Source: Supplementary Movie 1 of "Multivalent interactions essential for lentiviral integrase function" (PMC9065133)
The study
The authors examine the intasome of maedi-visna virus (MVV), a sheep lentivirus. This is the complex of viral integrase and viral DNA ends that inserts viral DNA into a host chromosome. They study its structure, its function and its binding to the host protein LEDGF/p75.

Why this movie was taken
It belongs to a single-molecule TIRF experiment on purified components, with no cells. Intasomes carrying biotin- and Cy3-labelled viral DNA were fixed to a streptavidin-coated cover slip in a flow cell and incubated with LEDGF/p75 labelled with the dye Surf649. This recording was made in 1.0 M NaCl. Yellow reports Cy3 (viral DNA) and is shown in the initial 5 frames only; the following frames, about 195, show red, Surf649 (LEDGF/p75), under continuous 640 nm laser illumination. Single panel, 14.4 by 14.4 µm; scale bar 3 µm. Real time, 5 frames per second, 40 s in total.

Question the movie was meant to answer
Is LEDGF/p75 signal found at the positions of the intasomes, and how does its intensity at each spot behave over time under continuous illumination?

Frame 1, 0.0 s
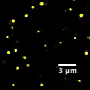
The system is a purified piece of retroviral machinery: the MVV intasome, in which integrase multimers clasp the two ends of viral DNA and catalyse their insertion into host DNA. Earlier cryo-EM work showed that the MVV assembly is unusually large, with sixteen integrase subunits. In infected cells, LEDGF/p75 tethers lentiviral intasomes to chromatin: its integrase-binding domain grips the interface of a catalytic-core dimer, while its PWWP domain reads H3K36-methylated nucleosomes, steering integration toward active genes. A complex with so many subunits could offer several docking sites, so the coming Surf649 signal can test whether LEDGF/p75 sits on intasomes and, if dyes bleach one at a time, roughly how many copies each holds. The 1.0 M NaCl makes this demanding, since it weakens electrostatic contacts.

For now, only viral DNA is reported. Roughly twenty well-separated Cy3 spots show DNA held on the streptavidin surface, each blurred by diffraction to far larger than one complex. Their brightness varies, probably because of differing dye number or state, or because some spots hold several complexes. Cy3 alone cannot distinguish intact intasomes from bare viral DNA, and LEDGF/p75 occupancy is not yet visible.

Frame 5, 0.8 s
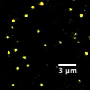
The viral DNA stays anchored. Every bright Cy3 spot keeps its position over these 0.8 s, as expected for the biotin–streptavidin bond, which releases over days and is known to tolerate high salt. These positions should therefore serve as the map for locating LEDGF/p75.

What varies is mostly the dim spots. Two near the middle of the field fade by about 0.4 s and recover by 0.8 s, so they are not lost to bleaching or release; Cy3 blinking or photon noise at 0.2 s exposures probably explains this. Bright spots fluctuate proportionally less, consistent with more dyes per spot, though that does not count complexes.

Beside one dim spot, a neighbour barely detectable at the start strengthens by 0.4 s and persists, while another comes and goes. These could be dyes leaving a dark state or DNA settling loosely on the surface; five frames cannot separate them. LEDGF/p75 is still unreported.

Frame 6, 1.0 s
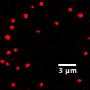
LEDGF/p75 is already docked on most of the anchored complexes: about 18 of 21 Surf649 spots lie on mapped Cy3 positions, where scattering the same spots at random would match only one or two. The abrupt appearance is the switch from Cy3 to Surf649 reporting, not a binding event. Cy3 bleed-through cannot explain it, because one bright Cy3 spot at lower left has no Surf649.

Contact surviving 1.0 M NaCl fits the known grip of the integrase-binding domain on the catalytic-core dimer, made of hydrophobic packing and hydrogen bonds. The same domain also makes a charged contact with integrase's N-terminal domain, and charge-reversing mutations there abolish binding to non-primate lentiviral integrases (PMC2606027), so salt probably weakens part of the interface. LEDGF/p75 merely clinging electrostatically to DNA is less likely, making intasomes the likely partner at these spots.

The match is incomplete. About six Cy3 spots, mostly dim ones right of centre, lack LEDGF/p75, perhaps bare DNA, unoccupied intasomes or unlabelled protein; another, cut by the top edge, shows at most a faint trace. Three Surf649 spots lack steady Cy3, probably from dark Cy3 or surface-adsorbed protein. Surf649 brightness tracks Cy3 only weakly: two modest Cy3 spots at left carry strong LEDGF/p75 signal, suggesting variable occupancy, which bleaching should test.

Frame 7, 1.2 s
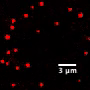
LEDGF/p75 stays docked nearly everywhere: all 21 Surf649 spots remain in place 0.2 s later, most changing no more than photon noise would allow. The protein is therefore held at fixed sites rather than sampling the surface, since molecules diffusing freely in solution would cross a spot in milliseconds. One frame interval is too short to set a residence time.

The exception is the spot at lower right, which loses much of its signal but does not vanish. A partial loss like this could mean that one of several Surf649 dyes bleached, leaving others lit, or that a lone dye went dark partway through the exposure. Release of one LEDGF/p75 copy, or a brief blink, would look the same. If the lower level persists as a plateau, more than one labelled LEDGF/p75 probably shared this spot; if the signal disappears next, a single dye is more likely.

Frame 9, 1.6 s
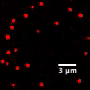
The lower-right complex has kept its LEDGF/p75: its Surf649 signal is back by 1.4 s and stays bright at 1.6 s in the same place. My suggestion that a dye there had bleached is therefore wrong, since bleaching is irreversible. A reversible dark state of the dye, known for many far-red fluorophores, is the likeliest cause. Release followed by a fresh labelled LEDGF/p75 binding within one or two frames would look similar, but probably needs more free protein than this dark background suggests. The dip cannot reveal copy number, because either one of several dyes or a lone dye dark for part of the exposure would produce it.

All 21 spots still hold LEDGF/p75, and none shows a clear sustained step down; the weaker ones, such as that at the right edge, only flicker. Occupancy thus looks stable so far in 1.0 M NaCl, and only drops that persist should count as possible bleaching or loss.

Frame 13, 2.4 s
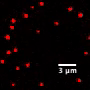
One anchored complex has lost its visible LEDGF/p75: the small Surf649 spot just inside the left-edge one weakens to a trace at 1.8 s, then stays at background from 2.0 to 2.4 s. The trace probably means the dye went dark partway through that exposure, so this looks like a single step to zero, as expected if only one active dye was left there. That suggests one labelled LEDGF/p75, though unlabelled copies would be invisible.

Photobleaching is the likeliest cause under continuous 640 nm light, but release of the protein would look identical. A long dark state also remains possible, although this spot has already been dark longer than the lower-right one was before it recovered.

The other 20 spots keep LEDGF/p75, and the right-edge one dims and partly returns, so it is still flickering. The brightest spots look saturated on this display, so the loss of one dye among several there could go unseen.

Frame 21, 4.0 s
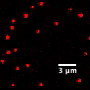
LEDGF/p75 is still held at all 20 remaining sites, but one complex now shows what earlier spots did not: a lasting partial loss. The upper of the two upper-right Surf649 spots starts to drop at 2.6 s and from 2.8 s stays at little more than half its former level through 4.0 s, fluctuating around that. A lower plateau suggests that at least two active dyes shared this spot and one, probably, bleached. That fits several LEDGF/p75 copies on one intasome, but two complexes closer than the diffraction limit, or a doubly labelled protein, would give the same step. Release of one copy also remains possible.

The upper of the close pair at upper left looks similar but milder, weaker from 3.4 s onward, though 0.6 s is too short to be sure. The central complex dims at 2.8 s and recovers by 3.2 s, and the one left of centre dims at 3.4 s and recovers by 3.8 s, so their protein stayed bound while the dyes flickered. The spot lost at 1.8–2.0 s remains dark, which makes a brief blink less likely there.

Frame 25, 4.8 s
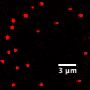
LEDGF/p75 is still docked at 19 of the 20 sites, and most of what changes here looks like reversible dye behaviour, not protein leaving. The complex just left of centre shows this best: its Surf649 signal falls to a trace at 4.6 s, then partly returns at 4.8 s in the same place. A dye passing through a dark state explains that more simply than release and rebinding within 0.2 s.

The upper member of the close pair at upper left regains its strength from 4.2 s and holds it, so its earlier weakening was not a lasting step. The upper-right complex remains dim, still consistent with a dye lost there.

The right-edge complex drops almost to background at 4.8 s after being clearly lit at 4.6 s. Its history of flickering makes bleaching or release premature to claim from one frame. The spot lost around 2 s stays dark, which continues to favour permanent bleaching or release over a short blink.

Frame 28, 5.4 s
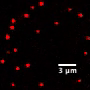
Two complexes now lose part, not all, of their LEDGF/p75 signal. The left member of the close pair in the left-hand group drops sharply at 5.0 s, partly returns at 5.2 s and is low again at 5.4 s. Until then it had been steady and about twice as bright as the dimmest complexes, and it never reaches background, so probably at least two active dyes were present, one is now lost or dark, and what remains flickers. The lower of the two upper-right complexes, one of the brightest, also falls by roughly a quarter from 4.8–5.0 s and has not recovered, as expected if one of several dyes bleached. Release of single LEDGF/p75 copies would look the same, and 0.4 s is short.

LEDGF/p75 remains at the right-edge complex: its Surf649 signal, almost gone at 4.8 s, reappears at the same site at 5.0 s and is clearly lit by 5.4 s. Holding back from calling that loss was right; a dye returning from a dark state is simpler than protein leaving and being replaced. The lower-left complex only fluctuates. The upper of the two upper-right ones stays at its lower level, and the spot lost around 2 s stays dark.

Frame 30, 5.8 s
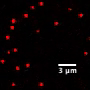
The lower-right complex has just lost its visible LEDGF/p75: its Surf649 signal is clear at 5.4 s, smaller at 5.6 s and indistinguishable from background at 5.8 s. This could be the last active dye there bleaching, the protein leaving, or a dark state. The same spot dipped at 1.2 s and recovered, so one dark frame cannot decide, though this time nothing is left. If it stays dark, only one or very few active dyes probably remained there.

LEDGF/p75 is still bound at the left member of the close pair in the left-hand group, because its signal returns at the same place at 5.6 s and persists at 5.8 s, though only at about half its level before 5.0 s. A partial loss of dyes with labelled protein still docked is therefore the better reading there. The complex above that pair, the brightest of all at the start, drops by about a quarter at 5.8 s, a possible step of the same kind if it lasts. The right-edge complex falls to a trace again and the one left of centre dims, both consistent with their earlier flicker. The lower of the two upper-right complexes keeps its reduced level, and the other complexes keep their LEDGF/p75.

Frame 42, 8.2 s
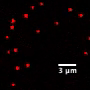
Two more complexes have lost their visible LEDGF/p75, and both did so in stages. The bottom-centre spot falls to about half by 6.2 s, holds that through 7.0 s and is dark from 7.2 s; the left-edge spot declines from about 6.8 s and is dark by 7.8 s. An intermediate level before darkness suggests at least two active dyes per site, probably bleaching in turn. That fits an intasome holding several LEDGF/p75 copies, although sequential release, double labelling or neighbouring complexes would look alike.

The complex above the left-hand pair descends a clearer staircase: its drop at 5.8 s holds for over a second, then it falls again at 7.2–7.4 s to less than half its starting level, so at least three active dyes probably shared this spot. The top complex drops at 7.6–7.8 s almost to a trace and returns by 8.2 s, but only to about 60% of its earlier level. The upper of the two upper-right complexes flares briefly, at 6.2 and 8.2 s, yet its average stays at the level it reached at 2.8 s. The lower-right site has stayed dark for 2.4 s, favouring bleaching or release. LEDGF/p75 remains visible at 17 of 21 sites.

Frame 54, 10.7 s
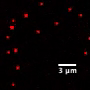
Two more complexes have lost their visible LEDGF/p75, and they did so differently. The right-hand complex of the two below the left-hand pair stays bright through 9.2 s, falls at 9.4 s, holds a low level through 10.5 s and is dark at 10.7 s. This staged decline again suggests at least two active dyes, probably bleaching in turn, although the final dark frame alone could be a blink. The upper-left complex nearest the top one goes from a steady level to a trace at 8.6 s in one step, then stays dark for about 2 s, as expected of a single active dye.

That one-step complex offers a yardstick. The lower of the two upper-right complexes steps down again at 8.4 s, and it, the upper of that two, the top complex and the one above the left-hand pair now all hold roughly the brightness the one-step complex had before it vanished. Sites that began at very different brightness converging on one level is what one remaining dye each would produce, so labelled LEDGF/p75 probably stays docked at each after its partners went dark.

LEDGF/p75 is still visible at 15 of 21 sites. The upper member of the upper-left pair falls at 10.5–10.7 s, a possible step. The four earlier losses remain dark, with no sign of fresh labelled LEDGF/p75 replacing them; that fits bleaching, but does not exclude release.

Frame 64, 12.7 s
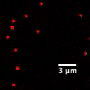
LEDGF/p75 signal has now gone from three more complexes, leaving it visible at 12 of 21 sites. The left member of the left-hand pair goes from lit at 10.9 s to dark by 11.1 s and stays dark, a clean final step from the half level it had held since 5.0 s. The upper of the two upper-right complexes is lit at 11.9 s and dark from 12.1 s, again from a lower plateau. The central complex weakens by 12.3 s and is absent at 12.7 s, where one frame cannot exclude a blink.

Three others lose signal only in part. The right member of the left-hand pair drops at 11.1 s to about 60% of its earlier level and holds there for 1.6 s. The complex between the top one and the upper-left pair falls at 11.9 s to a lower level that lasts to 12.7 s, and the upper member of the upper-left pair has stayed at about half since 10.5 s. All three settle close to the brightness shared by the other reduced complexes, consistent with one active dye each on LEDGF/p75 that stays docked. The complex below the left-hand pair keeps its full level. Scattered, unsynchronised losses suit independent bleaching, though release remains possible.

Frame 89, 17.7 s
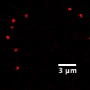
LEDGF/p75 signal keeps disappearing one complex at a time, and one return shows that not every dark site is permanently lost. The upper of the two upper-right complexes, dark since 12.1 s, is lit again from 14.7 s and soon regains the level it had before. A dye dark for about 2.6 s and then returning explains that equal brightness most simply; fresh binding of one labelled LEDGF/p75 could also do so. Darkness of a few seconds therefore does not prove bleaching.

Four other sites go dark, each in one final step: the lower-left one at 13.1 s, the one left of centre at 13.5 s, the one below the right edge at 14.5 s and the top one at 15.5 s. The first three had held a single level almost throughout, as one active dye would; the top one vanished from the lower plateau it reached near 8 s. Signal remains at 9 of 21, counting a faint, flickering trace at the right edge.

The lower member of the upper-left pair stays steady until 15.9 s, falls to about half at 16.1 s and weakens further by 17.7 s, suggesting it held several active dyes and lost some, probably by bleaching. The complex between that pair and the top site flares at 14.3 s but otherwise keeps its lower level, which supports its earlier step. The complex below the left-hand pair halves at 17.7 s, too recent to judge.

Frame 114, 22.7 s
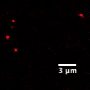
LEDGF/p75 signal disappears from three more complexes, leaving it clearly visible at 5 of 21 sites, and the losses again come separately. The upper of the two upper-right complexes is lit at 18.9 s and dark from 19.1 s. The one below the left-hand pair holds the half level it reached at 17.7 s for about 2 s and is dark from 20.1 s, a two-step staircase. The one between the top site and the upper-left pair stays lit through 21.7 s and is dark at 21.9 s, as if its last active dye went in one step. Bleaching remains likeliest, but the upper-right site has come back from darkness before. The right-edge complex, cut by the field edge, dwindles to intermittent traces too weak to time its loss.

The lower member of the upper-left pair still glows weakly, and the right member of the left-hand pair holds steady since its 11 s drop. Both support earlier partial dye loss with labelled protein still docked. Unless replaced unseen, LEDGF/p75 at these five sites has stayed bound for over 20 s in 1.0 M NaCl, so slow release is plausible elsewhere too.

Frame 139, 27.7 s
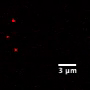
LEDGF/p75 signal is now down to 3 of 21 sites, after two more complexes went dark. The lower member of the upper-left pair flickers at a low level, flares once at 24.3 s, and is absent from 26.5 s. Its average lies below that of a steadily emitting dye elsewhere, so its last dye was probably switching on and off within exposures; that part of its dimness was reversible. The lower of the two upper-right complexes stays lit through 26.9 s and is dark from 27.1 to 27.7 s. It had held the shared lower level since 8.4 s, over 18 s on what is probably one dye. Bleaching or release is likelier than a blink, but 0.8 s cannot exclude one.

The complex above the left-hand pair blinks strongly: steady until 26.3 s, it is at background at 26.5 s, and by 27.7 s has dipped and returned several times, each return reaching no higher than the level it had held since 7.4 s. Going fully dark and back is what one remaining dye on retained LEDGF/p75 would do. The right member of the left-hand pair stays at its lower level, now for over 16 s, strong support for partial dye loss with LEDGF/p75 still docked. A faint trace recurs at the right edge, too weak to establish a return there.

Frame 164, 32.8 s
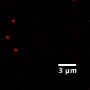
LEDGF/p75 remains docked at the same three left-hand complexes, none of which is lost in this interval. Unless it was replaced unseen, labelled protein has now stayed there for about 32 s in 1.0 M NaCl. As the last survivors of 21 sites, these three show that such long binding is possible, not that it is typical.

Their dips look like dye behaviour. The upper complex weakens at 31.2 s and recovers at once. The complex above the left-hand pair falls almost to background at 29.5–29.9 s and is back at its former level by 30.6 s. The right member of the left-hand pair holds its lower level, now for over 21 s.

A weak signal emerges at the top edge from 27.9 s, flickering and clearest at 32.6–32.8 s. It lies more than 1 µm from either upper-right complex, so it is not one of them returning. Instead it coincides with a viral DNA position, cut by the field edge, that showed Cy3 at the start but at most a faint Surf649 trace. LEDGF/p75 newly bound there, or already bound with a dye only now leaving a dark state, would look the same. The other emptied sites stay dark.

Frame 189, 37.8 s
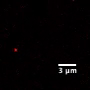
LEDGF/p75 is now clearly visible at only 1 of 21 sites, because two left-hand complexes went dark almost together. The upper one weakens at 34.8 s and is at background from 35.0 s; the one above the left-hand pair is at its usual level at 35.0 s and gone at 35.2 s. Both then stay dark through 37.8 s. Each dropped to zero from a plateau it had held for most of the movie, since about 10.5 s and 7.4 s, so each probably had one active dye left. Bleaching remains likeliest; release or a long dark state would look the same. Their near-coincident loss is probably chance, since a focus or laser change would also have dimmed the third.

That third complex, the right member of the left-hand pair, dips between 33.6 and 34.4 s and recovers by 34.6 s. Its lower level is about as bright as the two that vanished, so it too probably reports one dye, on LEDGF/p75 apparently held for almost 37 s in 1.0 M NaCl.

The top-edge signal only flickers faintly, so lasting LEDGF/p75 binding there is not established.

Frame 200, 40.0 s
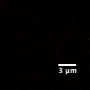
The last complex with clear LEDGF/p75 signal, the right member of the left-hand pair, goes dark: it is lit at 37.8 s and at background from 38.0 through 40.0 s. Its whole record now reads as a staircase: bright until about 11 s, a lower level for some 27 s, then nothing. It is not alone: about a dozen of the 21 sites passed through a lower plateau before darkness, and most final plateaus had similar brightness, about that of the sites that vanished in one step. That shared unit is the movie's best support for one dye per final step and at least two or three labelled LEDGF/p75 at many sites, if each carries one dye. About 2 s of darkness is still shorter than one dark phase that ended in recovery. The top-edge trace recurs until about 39 s and then fades.

LEDGF/p75 therefore began at most mapped intasome positions and its signal ran out site by site, in one or several drops amid reversible flicker. Darkness need not mean empty intasomes: bleaching is likeliest, but LEDGF/p75 release, or integrase leaving the DNA with it, would look alike. Comparing lifetimes at different laser powers could separate these.

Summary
The MVV intasome is an integrase multimer, sixteen subunits in earlier structures, that holds the viral DNA ends for insertion. LEDGF/p75 is known to dock on integrase through its integrase-binding domain and tether it to chromatin. Here Cy3 showed viral DNA anchored at about twenty fixed positions (0–0.8 s). When Surf649 was first shown at 1.0 s, LEDGF/p75 was already bound at 21 sites, about 18 of them on viral DNA, despite 1.0 M NaCl. Binding itself was not filmed.

The LEDGF/p75 signal then disappeared site by site: about 17 sites were visible at 8.2 s, 12 at 12.7 s, 5 at 22.7 s, 1 at 37.8 s and none clearly at 40.0 s. Summed over sites, it halved in about 11 s. About a dozen complexes went dark through one or more lower plateaus, others in a single step, and many flickered. Scattered, unsynchronised, stepwise losses with almost no lasting returns fit photobleaching of separate dyes on retained protein. LEDGF/p75 release, or integrase leaving the DNA with it, would look the same.

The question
Yes, LEDGF/p75 signal sits at intasome positions: comparing 0.0–0.8 s with 1.0 s, about 18 of 21 Surf649 spots match Cy3, where chance would give one or two. Roughly six Cy3 spots lack LEDGF/p75. The movie answers this part clearly, except that Cy3 marks viral DNA, not integrase.

Intensity at each site falls in steps and ends dark. At least four sites, such as the upper-left one nearest the top (8.6 s), show one level and one drop. Others descend in two, such as the right member of the left-hand pair (11.1 and 38.0 s) and bottom-centre (6.2 and 7.2 s), or three, such as the complex above the left-hand pair (5.8, 7.2 and 35.2 s). Most final plateaus share the brightness of the one-step sites, so that level probably marks one dye, and many sites began with two or three. This is a lower limit: blinking, display saturation in the brightest spots, and dark or missing labels hide copies, and a lentiviral intasome could hold up to 16 LEDGF/p75 (PMC13582839).

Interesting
LEDGF/p75 occupancy seems uneven: a bright Cy3 spot at lower left carries none, while modest Cy3 spots carry strong signal. Some DNA may lack integrase, or docking sites may be partly filled. The mismatch is clear, its cause uncertain. Labelling integrase with a third dye, and titrating LEDGF/p75, would test this.

One upper-right complex relit at 14.7 s, after 2.6 s of darkness, and regained its former one-dye brightness. A long dye dark state is likelier than fresh binding, but I am only moderately sure. A viral DNA position at the top edge, almost without LEDGF/p75 signal at first, flickered from 27.9 s, where new binding is equally possible. Washing out free LEDGF/p75, changing dye or photoprotective buffer, and imaging bare DNA with labelled protein would separate these.

Labelled LEDGF/p75 probably stayed on one complex for about 37 s in 1.0 M NaCl, suggesting slow dissociation through a grip that does not depend mainly on charge. Unseen replacement is possible, and one survivor is not typical. Time-lapse illumination, a chase with unlabelled LEDGF/p75, and a mutant that cannot bind integrase would measure true residence and specificity.

